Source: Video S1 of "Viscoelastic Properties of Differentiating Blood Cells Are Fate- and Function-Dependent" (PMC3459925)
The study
The authors induce human myeloid precursor cells (the HL-60/S4 line) to differentiate in culture into neutrophil-, monocyte- or macrophage-like cells, measure the mechanical properties of single suspended cells with an optical stretcher, and test how the cells behave in microfluidic channels and migration assays.

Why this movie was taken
It is part of the channel test, in which applied pressure (5-20 mbar range) pushes suspended cells through PDMS constrictions meant to mimic narrow blood vessels. The cells here are macrophage-like cells; no drug treatment is mentioned for this movie. The text cites it for the channel of 10 µm × 12 µm cross-section, apparently at 20 mbar, but the caption gives neither size nor pressure. Single greyscale view, with no fluorescent marker described. Long horizontal structures belong to the channel device; the paper does not label which bands are walls and which are channels, or the flow direction. Shown in real time; frame interval not stated, no clock. Scale bar 10 µm.

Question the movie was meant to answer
How do macrophage-like cells behave at and in the narrow channels under pressure, and over what time?

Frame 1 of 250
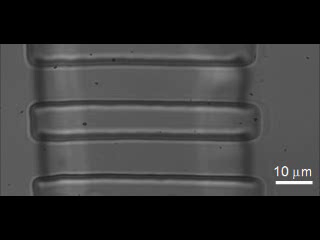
Macrophage-like cells derived from human HL-60/S4 precursors are about to be pushed, in suspension, into passages meant to mimic narrow blood vessels. The round-ended bars are probably PDMS walls. The gaps between them, roughly 10 µm wide by the scale bar and about 60 µm long, are probably the channels, since they open at both ends into wider chambers; flow direction cannot be told yet.

A myeloid cell entering such a gap has to change shape if it is wider than the passage. From other work, its resistance comes from the actin cortex, the cytoplasm with its intermediate filaments, and the nucleus, which is usually the stiffest large component. Excess membrane held in folds lets the surface stretch out without tearing. Pressure drives entry, so the cell need not crawl; how long it takes reflects its size, its stiffness and viscosity, and friction or adhesion at the wall. Macrophages are strongly adhesive tissue cells that do not normally recirculate, so slow entry or arrest is plausible, but that is a guess to be tested.

At this moment no cell is visible at the entrances or in the channels. The dark specks are about 1 µm, far too small to be cells. This is the unobstructed starting state.

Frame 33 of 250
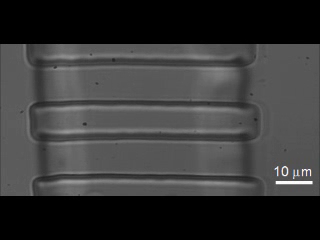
No macrophage-like cell has reached the channels yet. Both passages and the chambers at either end stay empty in every frame examined, so nothing can be said so far about how these cells deform or stick. A cell crossing in fewer than about five frames could have slipped between the frames examined, but none is caught entering, stalled or leaving.

The small specks keep their positions throughout, including those lying in the gaps and in the open chambers. They are therefore probably stuck to the device or lie in the optics rather than floating in the medium, and they report neither flow speed nor direction. Their stillness does not show that flow has stopped. The wait probably reflects a sparse cell suspension, since no cell is seen here blocking an entrance.

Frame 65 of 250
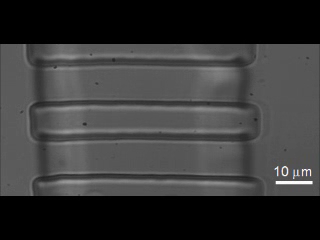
Still no macrophage-like cell has arrived. Both passages and the chambers stay empty in every frame examined, and nothing is deforming or stuck at an entrance, so this interval gives no evidence about cell stiffness or adhesion. A very fast transit between the frames examined remains possible, but no cell or trailing fragment is seen.

The passages also keep their shape and width, so any cell that later slows here will be meeting the constriction itself and not debris or an earlier cell visibly blocking the way. The shaded band across each mouth probably marks a step in channel height. If so, an arriving cell would be squeezed from above and below as well as from the sides, and its cortex and nucleus would have to yield in both directions.

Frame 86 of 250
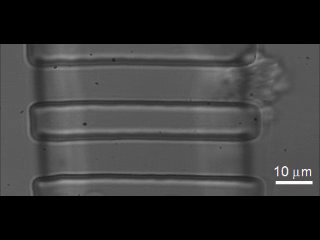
A macrophage-like cell has now reached one passage and plugs its mouth, with a front portion already inside and the bulk still in the chamber at the scale-bar end. The mouth was empty three frames earlier, so arrival and first entry were fast, as expected for a cell carried by pressure-driven flow and not crawling. Flow therefore probably runs from that chamber into the passage, although a single frame cannot exclude a cell leaving.

The cell body spans roughly 18-20 µm across an opening of about 10 µm, so it drapes over the wall ends, with a small lobe against the neighbouring one. Its rough, lobed surface probably reflects ruffles and folds that could supply membrane as the body narrows; a small clump of cells is also possible. The soft periphery has probably yielded first. Further entry would require the cortex, bulk cytoplasm and nucleus to deform, but the nucleus cannot be identified here. Whether the cell is stalled is not yet known.

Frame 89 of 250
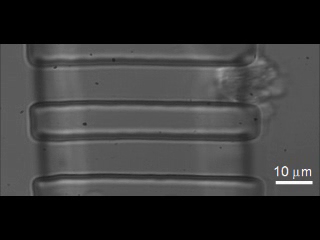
The macrophage-like cell is being drawn slowly into the passage, its shape giving way gradually under pressure. Within the mouth, granular cell material moves about 2 µm deeper, by similar small steps in each frame, and sharpens into a distinct front. The rear in the chamber follows by only about 1 µm or less, so the cell is lengthening as well as moving. This makes entry, with flow running inward from the scale-bar end, much more likely than exit.

Arrival took at most a few frames, but entry is now far slower: the limit is probably the deforming cell and not its delivery by flow. Creep like this fits a viscoelastic body whose cortex and cytoplasm yield and rearrange under load; friction or adhesion at the walls could slow it too. The sharper front may mean the cell now fills more of the channel height, or simply lies nearer focus. The small lobe stays against the neighbouring wall end, either pressed there or adhering. The nucleus still cannot be identified.

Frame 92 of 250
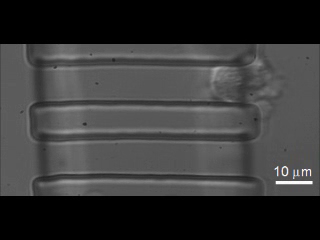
The macrophage-like cell keeps creeping into the passage, and the part inside is being moulded to the channel. Its front advances about another 1.5 µm in small steps with no stall or sudden release. It has become a clearly outlined, rounded cap spanning the channel from wall to wall. A cap this smooth probably means the cortex is stretched over the pressurised leading end, while folds and lobes remain on the part still outside.

The rear contour in the chamber now draws in by about 1-1.5 µm, nearly matching the front, so material is moving inward from the outer body and not only from a stretching tip. Steady creep fits cytoplasm and cortex flowing viscously under sustained load, though wall friction could set the same pace. The side lobe hardly moves and still rests on the neighbouring wall end. It may be held by adhesion or may simply be the last part to be drawn in. Much of the cell remains outside, and no nucleus can be distinguished.

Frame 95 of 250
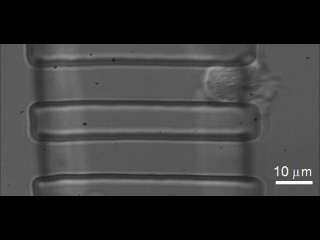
The macrophage-like cell is still flowing into the passage under pressure, and its outer body now seems to be emptying into the part inside. The rounded front advances about 2 µm, slightly more than over the previous three frames, again without a stall or sudden jump. Roughly 11 µm of the cell now lies within the channel.

The material outside has become fainter and streaked, with lines converging on the mouth where rounded lobes stood before. Its surface folds are probably being pulled taut and unfolded as volume drains inward, although a change in focus could add to the fading. The far edge retreats only slightly, so the outer part seems to be thinning more than shortening. The side lobe on the neighbouring wall end also shrinks, which favours a soft portion being drawn in over firm anchorage, though weak adhesion could still delay it.

Granular texture inside is also somewhat more lengthwise, as expected for cytoplasm stretched along the channel. No nucleus is distinguishable.

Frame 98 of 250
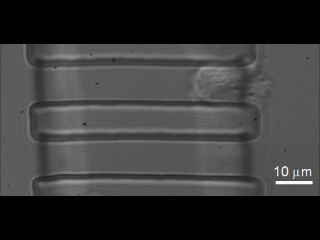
The macrophage-like cell is moving into the passage a little faster, and its rear now follows its front. The leading end gains about 2.5-3 µm, against about 2 µm in the previous interval, while the far edge in the chamber retreats by a similar amount. The cell is therefore advancing more as a whole, not mainly lengthening and thinning outside. As less material remains to be squeezed through the mouth, resistance there probably falls; softening of the cortex under load could also contribute.

The lobe on the neighbouring wall end is now almost gone, with no obvious strand left behind, which further weakens the idea of firm anchorage. Streaks run from the outer remnant through the mouth into the body, consistent with cytoplasm and surface folds aligning as they are drawn in. The front stays rounded but is less crisp, with a faint rim ahead of it: perhaps cell material at another height, or defocus. No nucleus can be distinguished, so no nuclear delay can be identified.

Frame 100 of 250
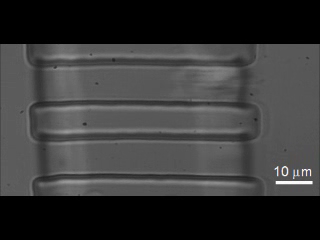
The macrophage-like cell has now broken through the mouth and is shooting along the passage, ending the slow creep. Its front first gains about 1.5 µm in one frame, already faster than before. In the next, the cell becomes a lengthwise smear reaching several micrometres deeper, while its remnant in the chamber all but vanishes. The smear probably records fast motion during the exposure, so its length is not a true cell length.

This acceleration supports the earlier idea of falling resistance. Once the widest part is through, little further squeezing is needed, and pressure works mainly against wall friction and fluid drag. A nucleus clearing the mouth could contribute, but none can be identified. The clean loss of the outer portion argues against firm adhesion at the entrance, and no fragment is seen left behind. Entry, at roughly a dozen frames or slightly more, was therefore the limiting step so far.

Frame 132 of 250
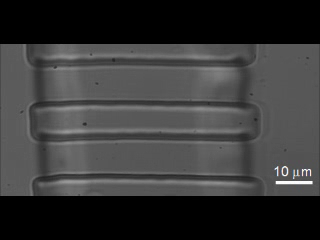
The macrophage-like cell has cleared the passage almost at once: one frame after breaking through the mouth it is a faint smear drawn out along most of the channel and already reaching toward the far end, and by the next frame it is gone. Both passages and the visible parts of the chambers then stay empty. The middle of the smear moved roughly 15-20 µm in that one frame, against less than 1 µm per frame for most of the entry. The smear runs toward the far end, so the cell left with the flow through the exit and did not fall back into the chamber it came from.

This strengthens the view that reshaping at the mouth sets the transit time: about fourteen frames of entry were followed by about two of passage. Once moulded to the channel, the cell apparently met too little friction or adhesion to stop it; contact was probably too brief for firm adhesion to mature. No tether or fragment is seen, and faint shading inside the mouth stays fixed, probably part of the device. The cell left too fast to show whether it rounded up again. One transit cannot show how typical this is.

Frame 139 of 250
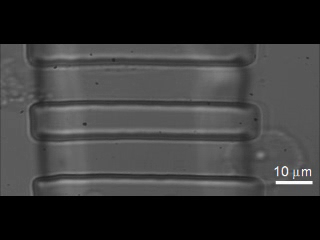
Two bodies of the macrophage-like population now respond very differently to the same pressure. At one mouth, a rounded body about 20 µm across, probably a cell, arrives within one frame and then almost stops, edging inward by only about 1-1.5 µm over six frames. This repeats the fast delivery and slow entry of the first cell. It is out of focus, so its true width, surface and nucleus cannot be judged, and it may sit above or below the channel's midplane.

In the neighbouring passage, cell material streaks from mouth to exit within about four frames and emerges as a loose, granular mass in the far chamber, confirming the flow direction. It shows no comparable pause at the mouth, so it was probably smaller or softer, though it could be a clump or a damaged cell. A faint strip lingers against the wall midway along, perhaps membrane or cytoplasm left behind by weak adhesion; whether it stays is not yet known.

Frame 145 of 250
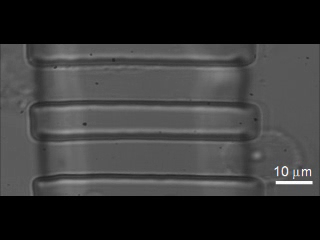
The two bodies remain far apart in behaviour, but the one that crossed quickly now almost stops as it leaves. Bright granules in its tail, beside the neighbouring wall end, drift only about 2-3 µm further over the whole interval, from nearly 1 µm in the first frame to less than half that later, while the rest of the mass hardly moves. That is far slower than the passage crossing, which covered the channel in about four frames. Flow should weaken as the channel widens, and brief adhesion at that corner could also hold the tail back. The mass stays loose and fades instead of rounding up, through defocus, dispersal or departure, so whether it is an intact cell remains doubtful.

The strip it apparently left along the passage wall persists in roughly the same place and lies close to the wall. This strengthens the idea of weakly attached membrane or cytoplasm, although near-wall flow is also slow.

The rounded body at the other entrance creeps only about 1 µm further in, without a burst. Its resistance still holds, whether from cortex, nucleus or wall contact; its bright centre is probably a lensing effect, not an identifiable nucleus.

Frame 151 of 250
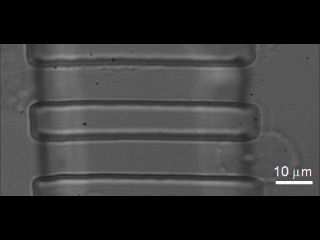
The rounded body at the entrance is still creeping in under pressure, and its interior now seems to be rearranging. The leading outline gains only about 1 µm and the rear edge moves in slightly less, while the bright centre shifts about 2.5 µm toward the passage in small steps and dims. A purely optical centre would be expected to follow the outline, so either the cell is losing its near-spherical, lens-like shape as it is squeezed, or refractile contents are moving ahead of the cortex. A change in height or focus could also dim the spot, and it still cannot be called a nucleus. Without a burst, entry remains limited by slow deformation or wall contact.

The strip in the neighbouring passage stays at nearly the same place, which favours material attached to the wall over material drifting in slow flow. Beyond the exit, the loose mass has practically stopped and fades further, with no sign of rounding up. At the upstream corner of that passage, on the outer wall end, a small piece of cell-like material has newly caught and stays, partly out of view. It does not visibly close the mouth; it could be a fragment or the edge of a larger cell, and its arrest is another hint that cell material can stick to or snag on these walls.

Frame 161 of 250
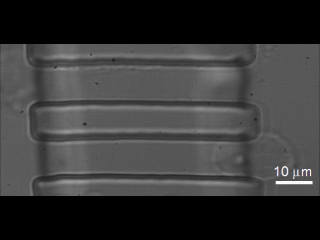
The rounded body is still entering by slow creep, and its internal contents are moving further ahead of its surface. The leading edge gains only about 1 µm over ten frames and the rear draws in by roughly 1-1.5 µm, whereas the refractile centre moves about 2.5 µm in small steps. That mismatch favours cytoplasm or an inclusion flowing toward the pressurised front while the outer layer is held back by cortical tension or wall contact, though changing lens-like optics could still contribute. The centre is bright again beyond the shaded mouth, so its earlier dimming probably came mostly from passing that band and is not good evidence for a loss of roundness.

This body has now spent more than twenty frames at the mouth, longer than the first cell's whole entry, and is not speeding up. Size, stiffness or adhesion could each explain this.

In the neighbouring passage, the faint strip persists by the wall, consistent with weakly attached residue. The loose material beyond its exit hardly moves.

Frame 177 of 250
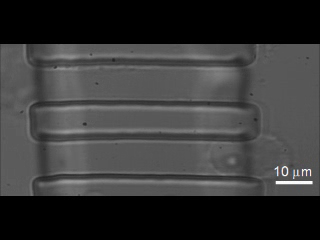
The rounded body at the mouth is still creeping in, but its leading end is now slowing and not building toward a release. Its leading cap and rear edge each advance about 1.5 µm in sixteen frames; the cap moves at about two-thirds of its pace over the previous interval, while the rear keeps its pace. The refractile centre moves about 2 µm, roughly two-thirds of it in the first half of the interval.

Decelerating creep under steady load fits a viscoelastic body whose cortex or contents tighten as they deform. Growing wall contact or a drop in pressure could do the same. This contrasts with the first cell, which accelerated before breaking through; this body has already resisted for around forty frames.

The centre has closed to about 6.5 µm behind the cap, so contents still shift forward inside a lagging surface. A darker ring now surrounds it, but optics could produce that, so it is not evidence of a nucleus. The outer portion looks fainter, perhaps thinning, although it is poorly focused.

The residue along the neighbouring passage wall persists, and that passage stays open.

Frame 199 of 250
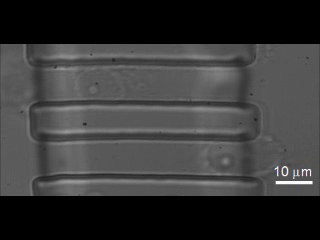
The rounded body at the mouth is still being pressed in, but its leading cap is coming close to a halt while the material behind it keeps arriving. Over 22 frames the cap gains only about 1 µm, roughly half its previous pace, whereas the refractile centre moves nearly 2 µm and the rear a little over 2 µm. The body is therefore shortening against a front that scarcely yields, which supports progressive tightening or growing wall contact; the inner part is probably filling out across the channel. Its outer part tapers from a broad dome toward a cone with taut edges, much as the first cell did while draining inward. Probably surface folds are being used up and the cortex pulled tight, but no release follows after some sixty frames.

Meanwhile another cell, or cell-like body, appears about three-quarters along the neighbouring passage, which showed no clear cell one frame earlier; it covered some 45-50 µm in about a frame. Its rounded front, about 13 µm long, nearly fills the width and trails granular material, perhaps stretched cytoplasm or a second fragment. Its rapid passage shows that driving pressure persists, so a general pressure drop is unlikely to explain the slow body; size, stiffness or wall contact remain. The population clearly varies widely in entry time.

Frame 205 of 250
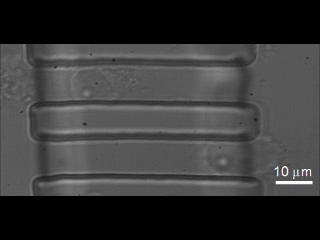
The cell in the upper of the two passages has almost stopped inside the channel, well past the mouth. After covering some 45-50 µm in about one frame, its smooth front now creeps only about 1.5 µm in six, and each step is smaller than the last. A small refractile inclusion keeps pace with the front, while the granular tail closes up behind by 2 µm or slightly more, so the body is compacting against a slowing front. Adhesion or friction along the wall, or pressure lost to partial plugging, could explain this. The earlier view that resistance lies mainly at the mouth is too simple.

Beyond its exit, the granular mass sharpens into lobes and shifts slightly back toward the exit, by about 1 µm, beginning as this cell lodges. The outflow that held it away has probably weakened, which favours partial plugging of the channel; a change in the mass's height would also sharpen it. It is most likely the earlier loose material, since it occupies the same place and no body is seen leaving.

The body at the other mouth creeps on slowly, its refractile centre gaining about 0.7 µm, and its outer cone fades further without release.

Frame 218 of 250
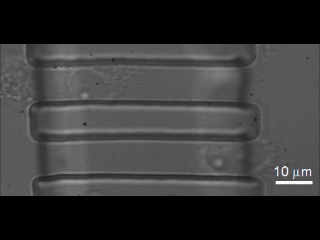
Both channel-bound cells are still giving way slowly under pressure, and neither is released. The cell stopped inside the upper passage gains only about 0.7 µm at its front in thirteen frames, while its granular tail gathers forward by roughly 1.5 µm, so the cell keeps compacting behind a slow front. Its inclusion drifts slightly forward and toward the wall, so the cytoplasm is still rearranging. A smooth, rounded region lies ahead of the granular material. It could be a nucleus or a smooth lobe, but contrast cannot decide.

In the body at the lower mouth, the refractile centre advances about 1.3 µm, close to its previous pace, and the cap roughly 0.4 µm. The outer cone shortens by around 2 µm, and the small lobe at the wall corner slides inward and fades. This favours slow drainage over firm anchorage, now for some eighty frames.

The granular mass beyond the upper exit stays put, perhaps held by adhesion or in slow flow.

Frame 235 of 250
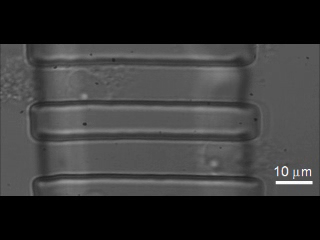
Both cells remain lodged, and their slow yielding is fading toward arrest under a pressure that earlier drove another cell through in a few frames. In the body at the lower mouth, the refractile centre moves only about 1.2 µm in seventeen frames, roughly half of it in the first six, while the cap barely advances. Contents are still crowding forward behind a surface that now hardly yields, probably limited by cortical tension or wall contact. Its once-rounded rear outline has drawn back to the mouth and is no longer clear, so most of the body now probably lies within the passage. What stays outside has lost the straight cone edges and is a faint, granular remnant: perhaps surface slackening as contents drain, or a change in height. After about a hundred frames entry is still not complete, against roughly a dozen for the first cell.

The front and inclusion of the cell in the upper passage shift only a few tenths of a micrometre, while its granular tail gathers forward by another 1-1.5 µm, so compaction behind a nearly fixed front continues. Firm wall contact or plugging fits, but adhesion is not proven. The mass beyond its exit stays in place, its granules slightly crisper.

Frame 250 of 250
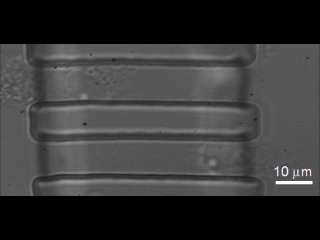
Both macrophage-like cells remain trapped as the movie ends, and the pressure now produces only residual creep. In the body at the lower mouth, the refractile centre drifts inward by only about 0.5 µm over fifteen frames, slower than before. The leading surface looks less evenly rounded, with a faint irregular lobe: perhaps local yielding of the cortex, though focus could contribute. The remnant outside grows fainter without a clear release, so slow drainage may continue. More than 110 frames at the mouth have not completed its entry.

The cell in the upper passage barely advances, and its inclusion is almost still. Its granular tail gathers slightly, so compaction behind a held front remains plausible. The mass beyond its exit stays put.

Overall, cells in this movie either squeeze through after a brief delay, cross rapidly, or lodge at the mouth or inside. Size, viscoelastic resistance, wall friction and adhesion could all favour lodging; this movie cannot separate them, or show whether either arrest is permanent.

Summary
Macrophage-like cells carried by pressure-driven flow must reshape to enter passages about 10 µm wide; cortex, cytoplasm and nucleus probably resist, while surface folds supply membrane. The frame interval is unstated, so times are in frames. Both passages stayed empty until the first cell plugged the upper mouth at frame 86. It crept inward, its front moulded into a smooth cap while its outer lobes drained in, then accelerated through the mouth at frames 98-100 and was gone by frame 102. In frames 135-138 loose granular material streaked through the upper passage, leaving a faint strip by the wall and stopping just beyond the exit. Meanwhile, a rounded body about 20 µm across had reached the lower mouth at frame 133 and crept for more than 110 frames, its front slowing almost to a halt; by the end most of it probably lay inside, without release. At frame 199 another cell appeared deep in the upper passage after about one frame of travel, then nearly stopped. Both remained lodged at frame 250, with only residual creep. Slowing creep fits viscoelastic yielding, but wall friction or adhesion could produce it too.

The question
The movie answers this partly. Macrophage-like cells arrive fast but usually slow at or in the constriction. One took about fourteen frames to squeeze in, then crossed in about two (frames 86-101). One body crossed in about four frames without a comparable pause, though it may not have been an intact cell (135-138). Two became lodged: one at the mouth (133-250), one inside the channel (199-250). Entry is thus often, but not always, the limiting step. In the paper's companion movie of monocyte-like cells, described as the same channels and driving pressure, clear passages last about one to six frames and none lodges, so long arrest is not simply imposed by the channel; both are described as real time, but equal frame intervals are assumed. Durations in seconds, applied pressure, the cause of arrest and its permanence cannot be read here, and so few cells cannot show what is typical.

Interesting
1. In the body at the lower mouth, the refractile centre advanced about 14 µm and the rear about 10 µm, while the leading edge gained about 8.5 µm and nearly stopped (frames 133-250). Cytoplasm or an inclusion may flow forward inside a restrained surface. Confident of the mismatch, less of its cause, since optics contribute. Test: label nucleus, membrane and actin, image confocally, and compare with actin or myosin inhibition.

2. The cell in the upper passage stopped after clearing the mouth, and its granular tail gathered behind a slow front from the start (199-250). As it lodged, the mass beyond the exit shifted back about 1 µm and sharpened, as if outflow had weakened. Partial plugging, wall adhesion or friction could hold the cell. The arrest is clear; the cause is not. Test: passivated versus ligand-coated channels, integrin blockade, and local pressure and flow measurement.

3. Passing material left a strip along the wall, which lasted until the later cell came to lie over it, and granular material beyond the exit did not visibly round up (139-250). More material caught at the upstream corner of the same passage from about frame 146. Squeezing might shed or damage membrane, or the material may have been a clump or damaged beforehand. Low confidence. Test: membrane dye and a viability dye before and after transit.

